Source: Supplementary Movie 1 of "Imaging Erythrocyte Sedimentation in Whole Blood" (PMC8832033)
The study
The authors compare three optical methods (blue-light transmission, two-photon and light-sheet microscopy) for looking directly at how human red blood cells are arranged while blood at rest sediments. Blood is from healthy volunteers, collected in EDTA tubes.

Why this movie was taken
It is the recording for the simplest, marker-free method. Unstained erythrocytes in their own (autologous) plasma, hematocrit 45%, fill the gap (about 150 µm) between two upright glass slides sealed with petroleum jelly at top and bottom. A stereomicroscope with a horizontal axis views the sample from the side, lit from behind with blue light. Hemoglobin absorbs this light, so areas with cells are dark; bright areas have no cells along the light path. It is a projection through the whole thickness. Single panel, recorded at 0.2 frames per second (one per 5 s); printed clock in h:min, 00:00 to 00:31. Picture width about 1 cm. The experimenter shifts the sample periodically to keep the top surface of the cell suspension in view, so some whole-image jumps are not sample motion.

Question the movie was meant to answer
How are the erythrocytes and plasma arranged during sedimentation, and does this change with time?

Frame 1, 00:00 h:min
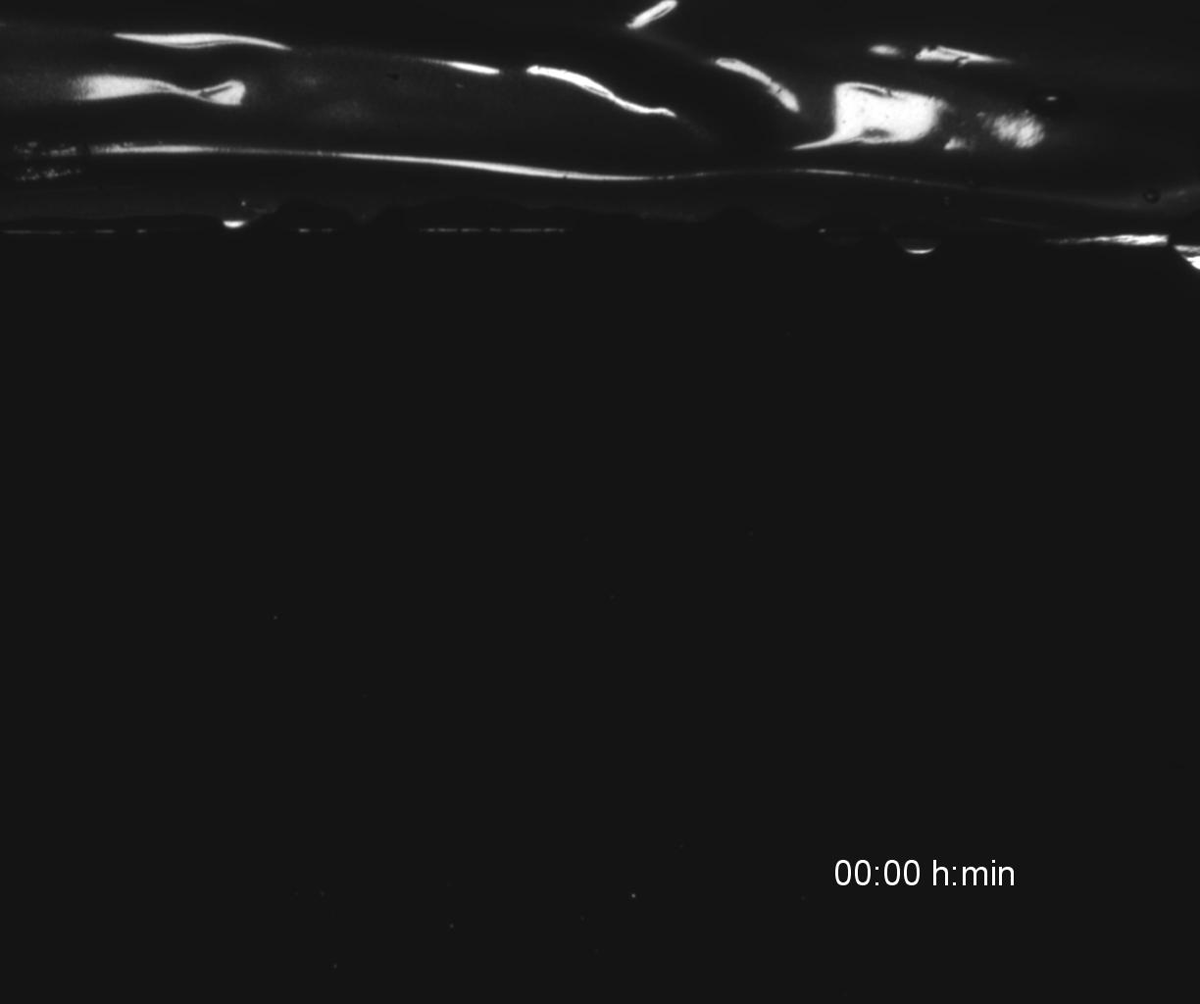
The erythrocytes are still spread through their plasma and have not visibly begun to settle. Below the petroleum-jelly seal the suspension blocks the blue light almost evenly. At 45% hematocrit, a light path of about 150 µm crosses many hemoglobin-filled cells, so no cell-free plasma layer or channel shows. The bright streaks and small crescents along the top belong to the seal and probably to trapped air, not to separated plasma.

Erythrocytes are slightly denser than plasma, so gravity pulls them down, but a single cell sinks only very slowly. In other work, fibrinogen and other large plasma proteins make resting erythrocytes stack into rouleaux within seconds to minutes, and at this hematocrit the rouleaux join into a network spanning the sample. EDTA binds calcium and prevents clotting, so this adhesion is reversible and involves no fibrin. As the network compacts under its own weight, the plasma in its pores must escape upward.

The experiment asks how that exchange is organised: whether separate aggregates fall through plasma, or a connected network collapses and opens paths for plasma. Rouleaux may already be forming here, but the even darkness cannot tell, because single cells are not resolved and overlapping cells would hide small gaps.

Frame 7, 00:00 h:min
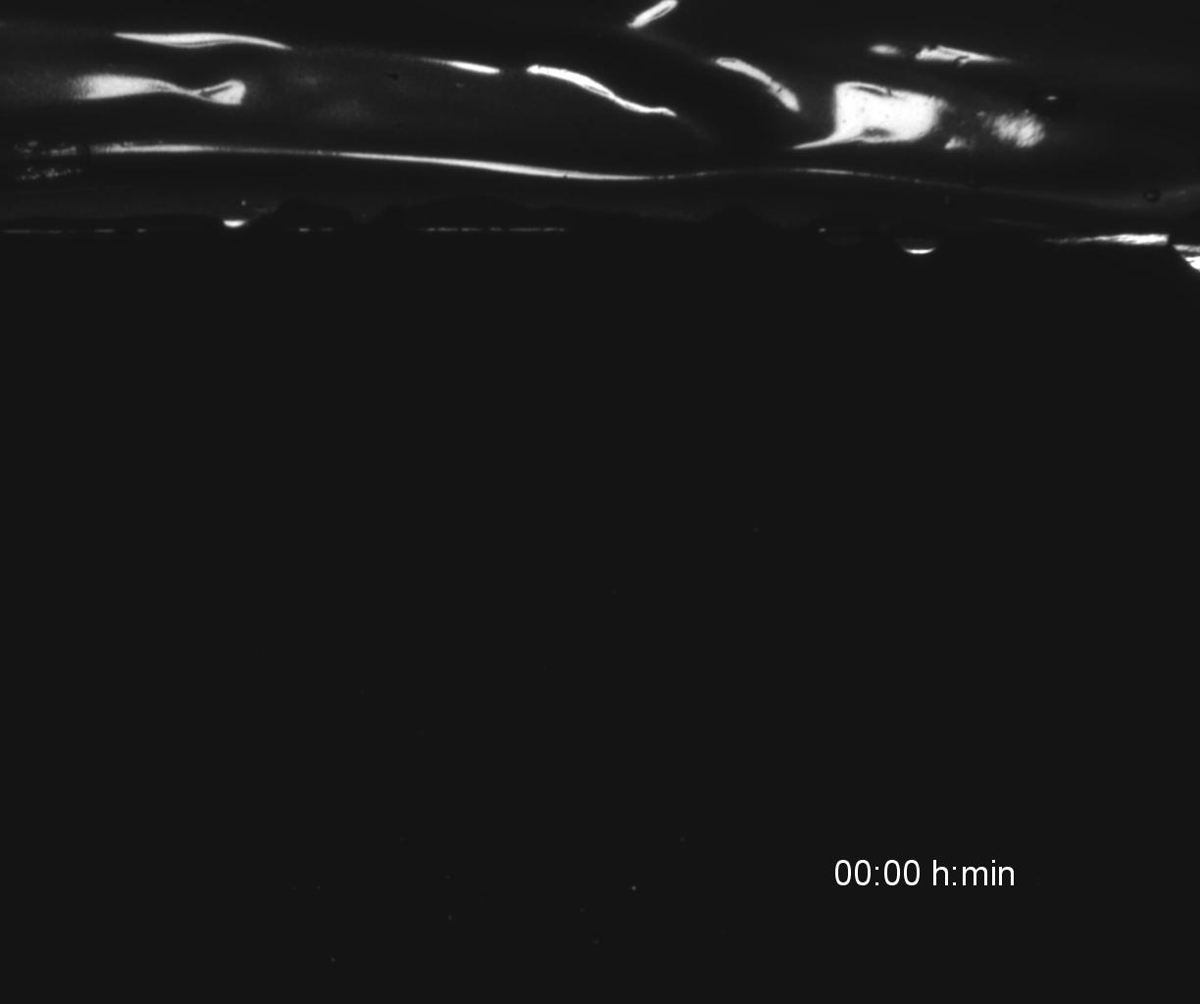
The erythrocytes stay dispersed over these roughly 30 seconds. They have not drawn away from the seal to leave a continuous plasma layer, and hemoglobin still blocks the light almost everywhere. The small crescent under one trapped bubble brightens slightly, which could mean a few cells are leaving its underside, but the change is too small to call a settling front.

The suspension is not quite motionless inside, though. Every pinpoint gap bright enough to follow drifts upward while the seal stays in place, so the sample itself was not shifted. The deepest points rise by about 50–60 µm, roughly 2 µm/s, but those nearer the seal only about half as fast. Such an orderly slowing toward a fixed boundary suggests that the whole suspension creeps upward, carrying tiny cell-poor spots or light, non-absorbing particles with it, probably as leftover flow from filling. Plasma seeping up between the cells could add to the motion, and so few points cannot separate the two. The cells are probably still aggregating, a stage this projection cannot resolve, and no plasma channels are visible.

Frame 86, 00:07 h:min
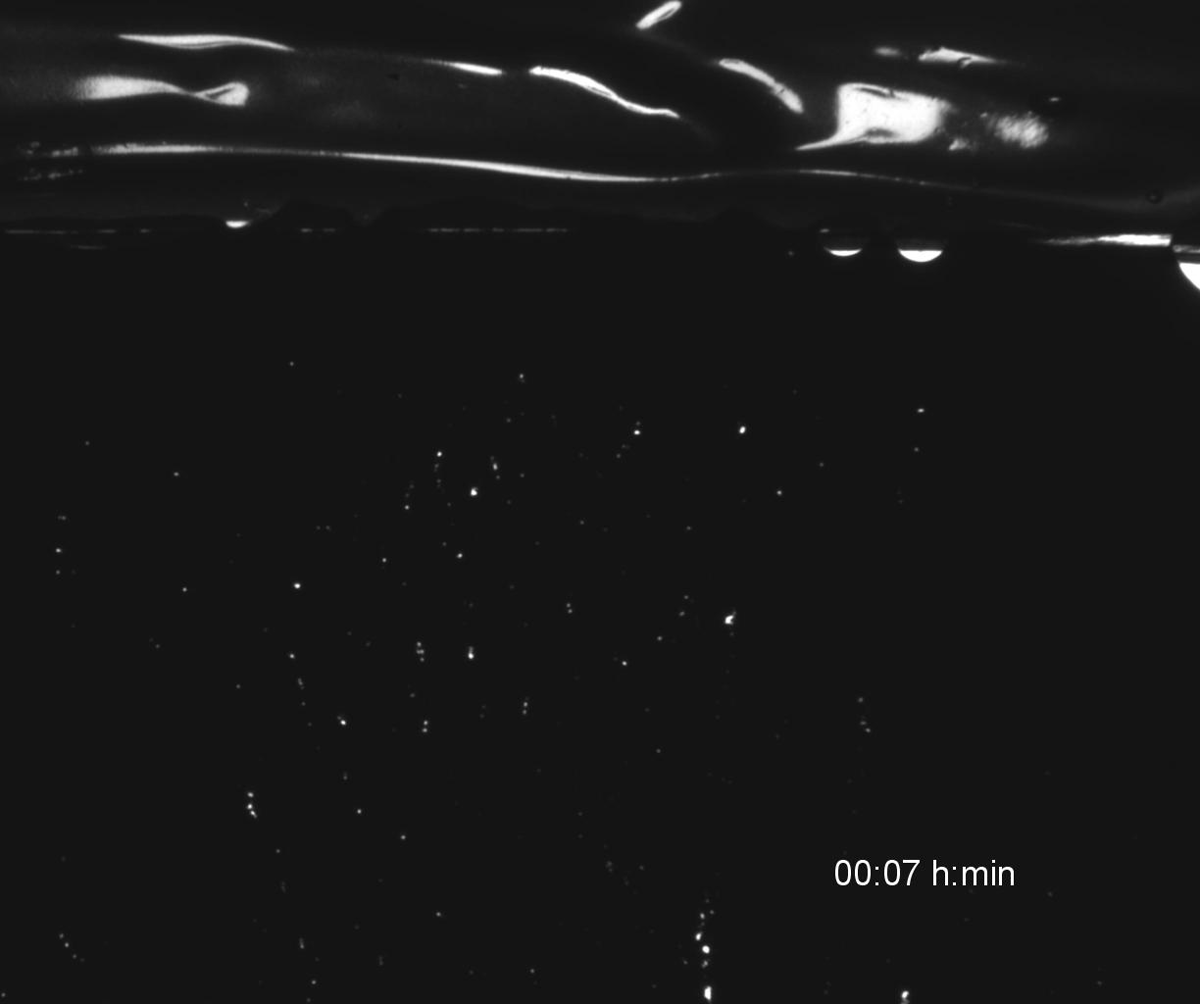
The erythrocyte suspension is opening from within before any continuous plasma layer forms beneath the seal. Cell-poor spots stay sparse and faint for about four minutes, then multiply and brighten between 5 and 7 minutes. Many are 30–80 µm across, and some line up in near-vertical chains. The delay followed by opening fits a rouleaux network that first bears its own weight, then yields; other work describes blood at rest as a gel in which cracks or channels form after a few minutes [PMC8067274]. Plasma squeezed from its pores probably finds weak paths and widens them.

The spots' growing number and size therefore report separation, but their motion mostly does not. Nearly all rise, at 2–3 µm/s deep down and about 1 µm/s in the upper few millimetres, while fanning outward to both sides. That is the pattern of a fluid rising toward a lid and spreading beneath it, so the cells and their small gaps are probably carried together by slow flow of the whole suspension.

The uppermost millimetre or so remains largely dark, so paths there are probably absent or masked by overlapping cells. The crescents under the seal enlarge and a second one brightens, suggesting local plasma collection, though expanding trapped air is possible.

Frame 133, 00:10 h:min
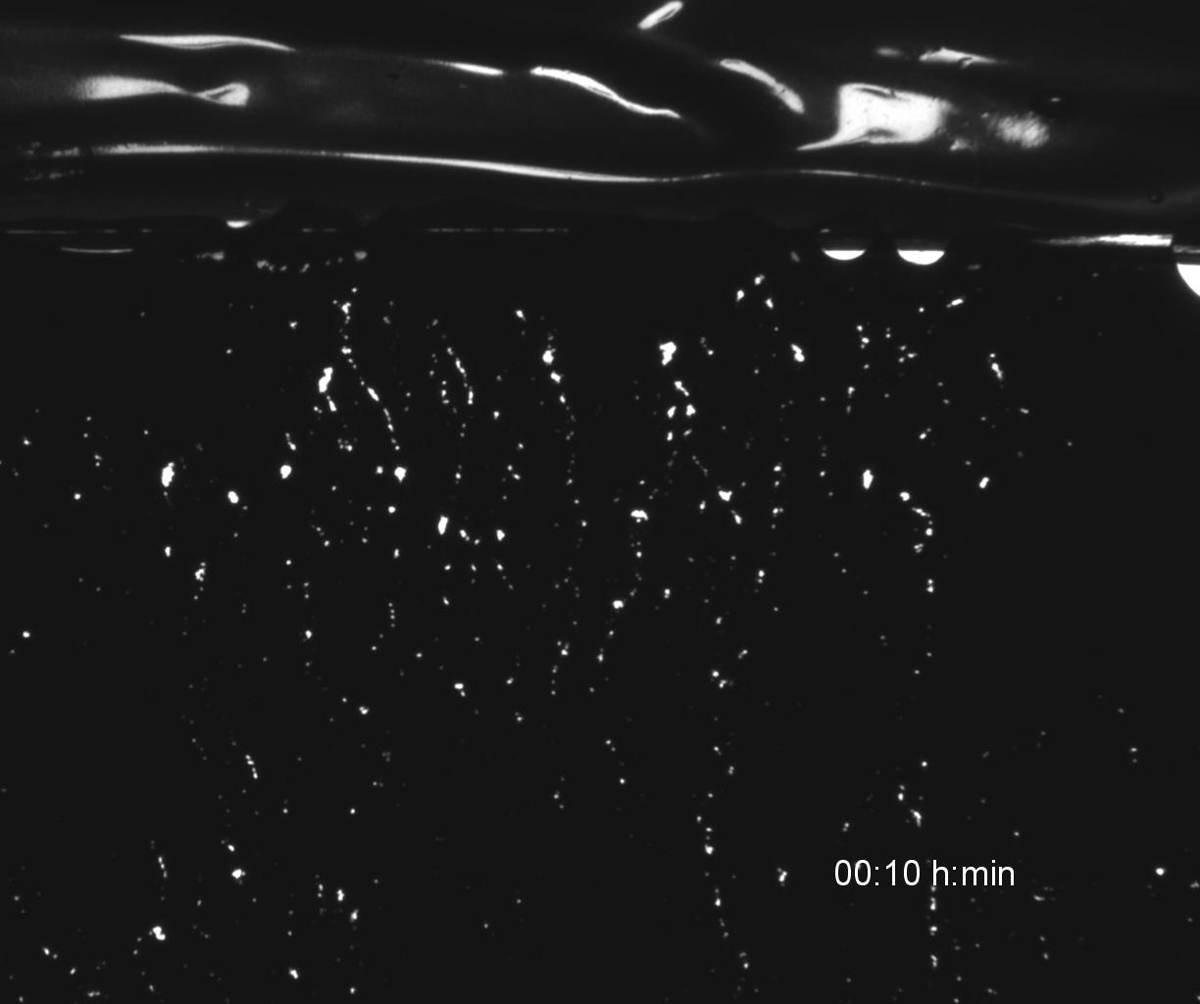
The erythrocyte network now drains along persistent, near-vertical paths. Scattered plasma-rich spots have become beaded, gently winding chains, some over a millimetre long. A large clear pocket low in the suspension rises by about 0.8 mm in two minutes (roughly 7 µm/s), with a string of smaller gaps beneath it, and several other chains also have their widest openings near the top. Small gaps at the same depth rise at only 2–3 µm/s while spreading toward both sides, which is probably drift of the whole suspension, so the pocket outruns the cells around it. This favours plasma following shared tracks, with pockets rising along them, over unrelated gaps opening at random. Flow probably loosens rouleaux along a track, lowering its resistance and drawing in more plasma. Beading may mark where cells still bridge or overlap a channel.

Openings also appear through the uppermost millimetre and reach just below the seal by 10 minutes, where a patchy row of clear spots suggests the first plasma collecting. A short thin line beside it has the same flat upper edge as the crescents and probably belongs to another trapped bubble. The suspension's top has not visibly dropped, so internal reorganisation still precedes a clear settling front.

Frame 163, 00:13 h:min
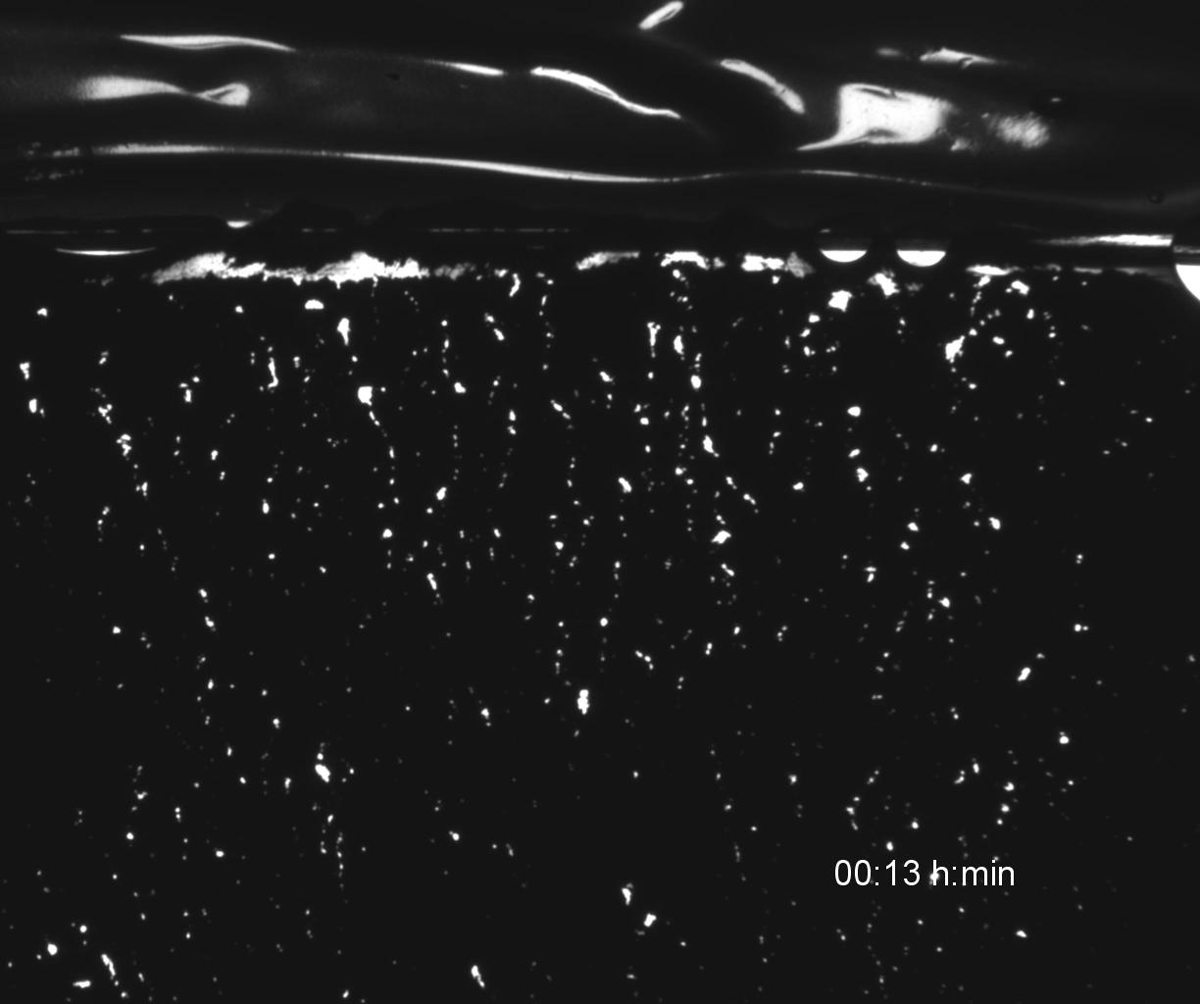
The draining erythrocyte network is now delivering plasma to its own top. The isolated clear spots beneath the seal widen and join from about 11 minutes, forming a patchy, ragged plasma layer, locally 200–300 µm deep, above areas where several tracks end. This is the first clear sign that the cell surface is dropping, though unevenly. Dark gaps between patches probably still hold enough cells to block the light.

One large pocket climbs roughly 0.7 mm in a little over a minute (about 10 µm/s) and nears the collecting plasma, while some bends and bright nodes along neighbouring tracks stay in place. This strengthens the idea of plasma moving through paths held by the network; narrow points probably hold pockets back until pressure opens them. Not every path lasts, however: two long chains deeper in the suspension break up or fade. Rouleaux may be settling back into them, or they may have drained, or overlapping cells may now hide them.

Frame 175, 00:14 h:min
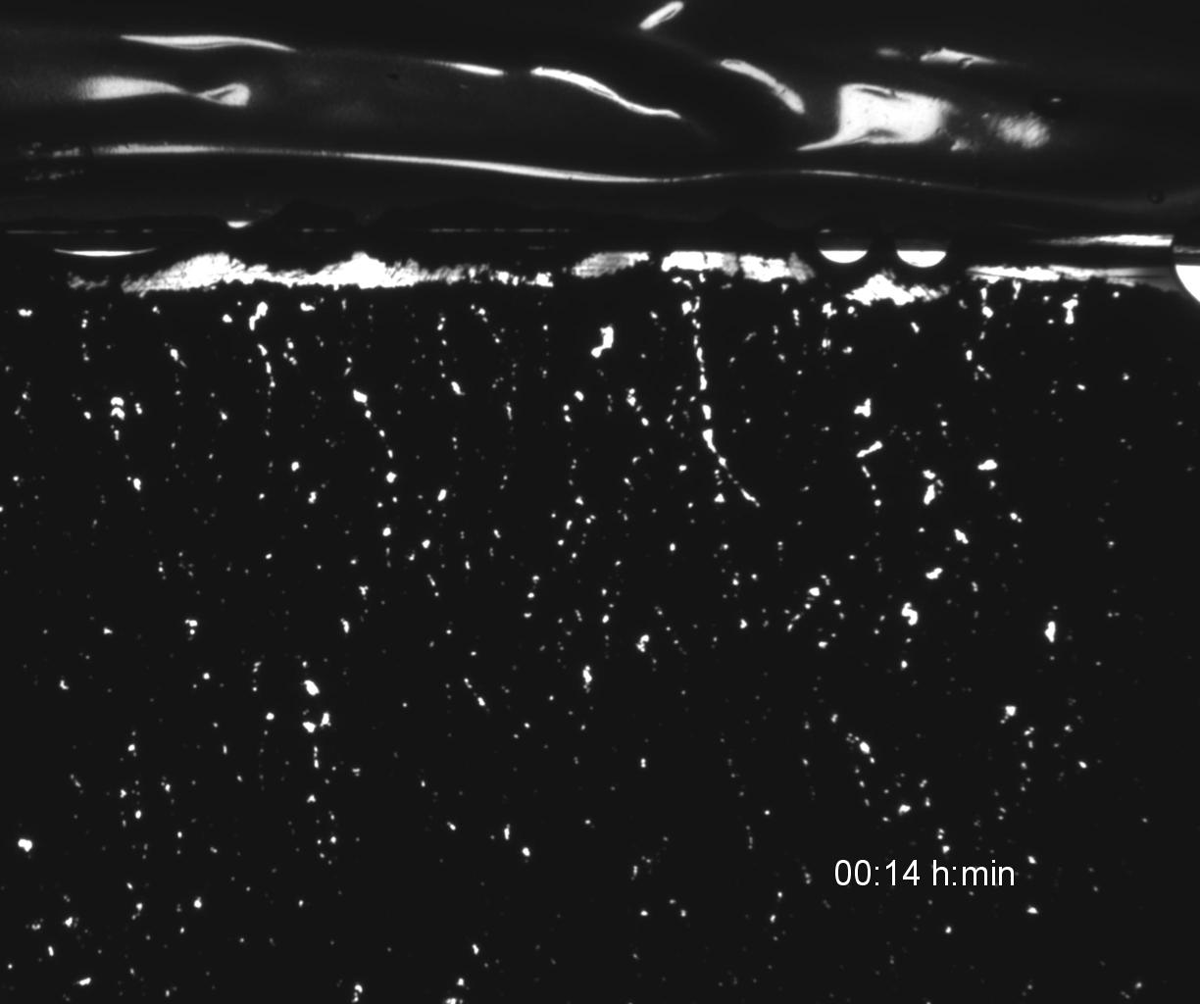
The erythrocyte network is now draining through at least one nearly continuous plasma channel. Within about a minute, a beaded track becomes a narrow, gently bent line nearly 2 mm long, running up to the plasma under the seal. Its bend and lower end barely move, so plasma probably opened the cell bridges between existing gaps rather than cutting a new path. As the beads link, a large pocket just below shrinks and breaks up, perhaps emptying into the channel, although cells closing over it would look the same.

Other pockets near the cell surface join the collecting plasma or disappear as the layer above grows. The layer's patches widen and fill in, leaving only a few dark gaps, so the erythrocyte surface is now receding across most of the width, still unevenly. Away from this channel, many paths remain beaded and some nodes stay in place. Separate openings keep increasing across the suspension, so this channel does not take over the drainage; plasma still leaves by many routes while the surrounding network holds together.

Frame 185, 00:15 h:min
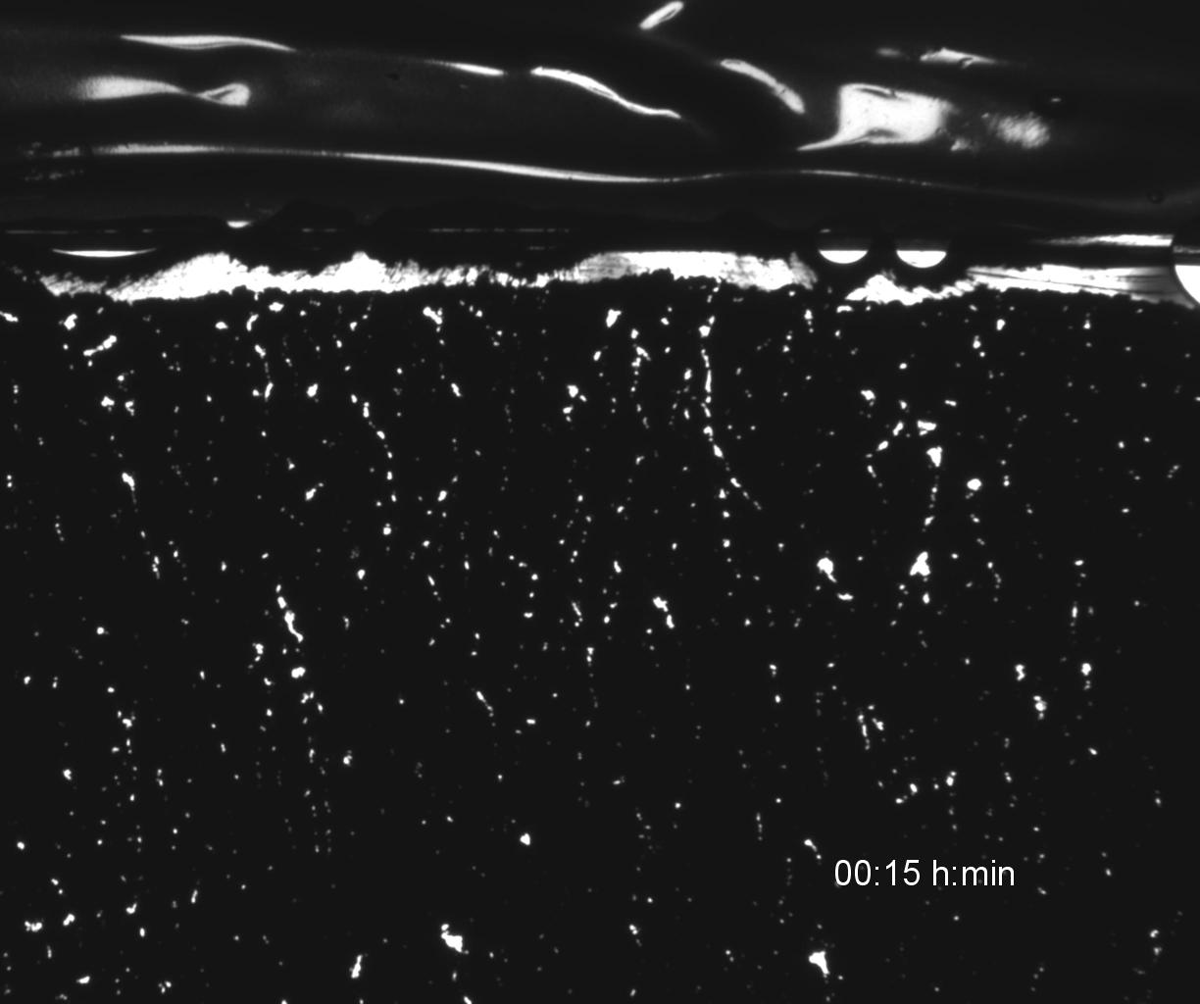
The plasma channel loses its continuous appearance within about 45 seconds as erythrocytes again block parts of its path. Its link to the plasma layer narrows to faint beads, then the remaining line thins and breaks up, although its curved course persists. Drainage has probably used up the nearby plasma, so the pressure holding the walls apart falls and loosened rouleaux lean or settle back in. The track need not have shut, however: light crosses the whole gap, so a narrower passage with cells in front or behind would also look beaded, and plasma may still seep through it.

Elsewhere, the compacting network keeps feeding pockets upward. One climbs about 0.4 mm (roughly 8 µm/s), and a beaded trail now links it to another pocket above, while deeper pockets also rise and lengthen. Tracks therefore seem to widen and narrow in turn as plasma passes. The collecting plasma closes most of its remaining gaps and deepens slightly, so the erythrocyte surface is receding as a more continuous, still ragged front.

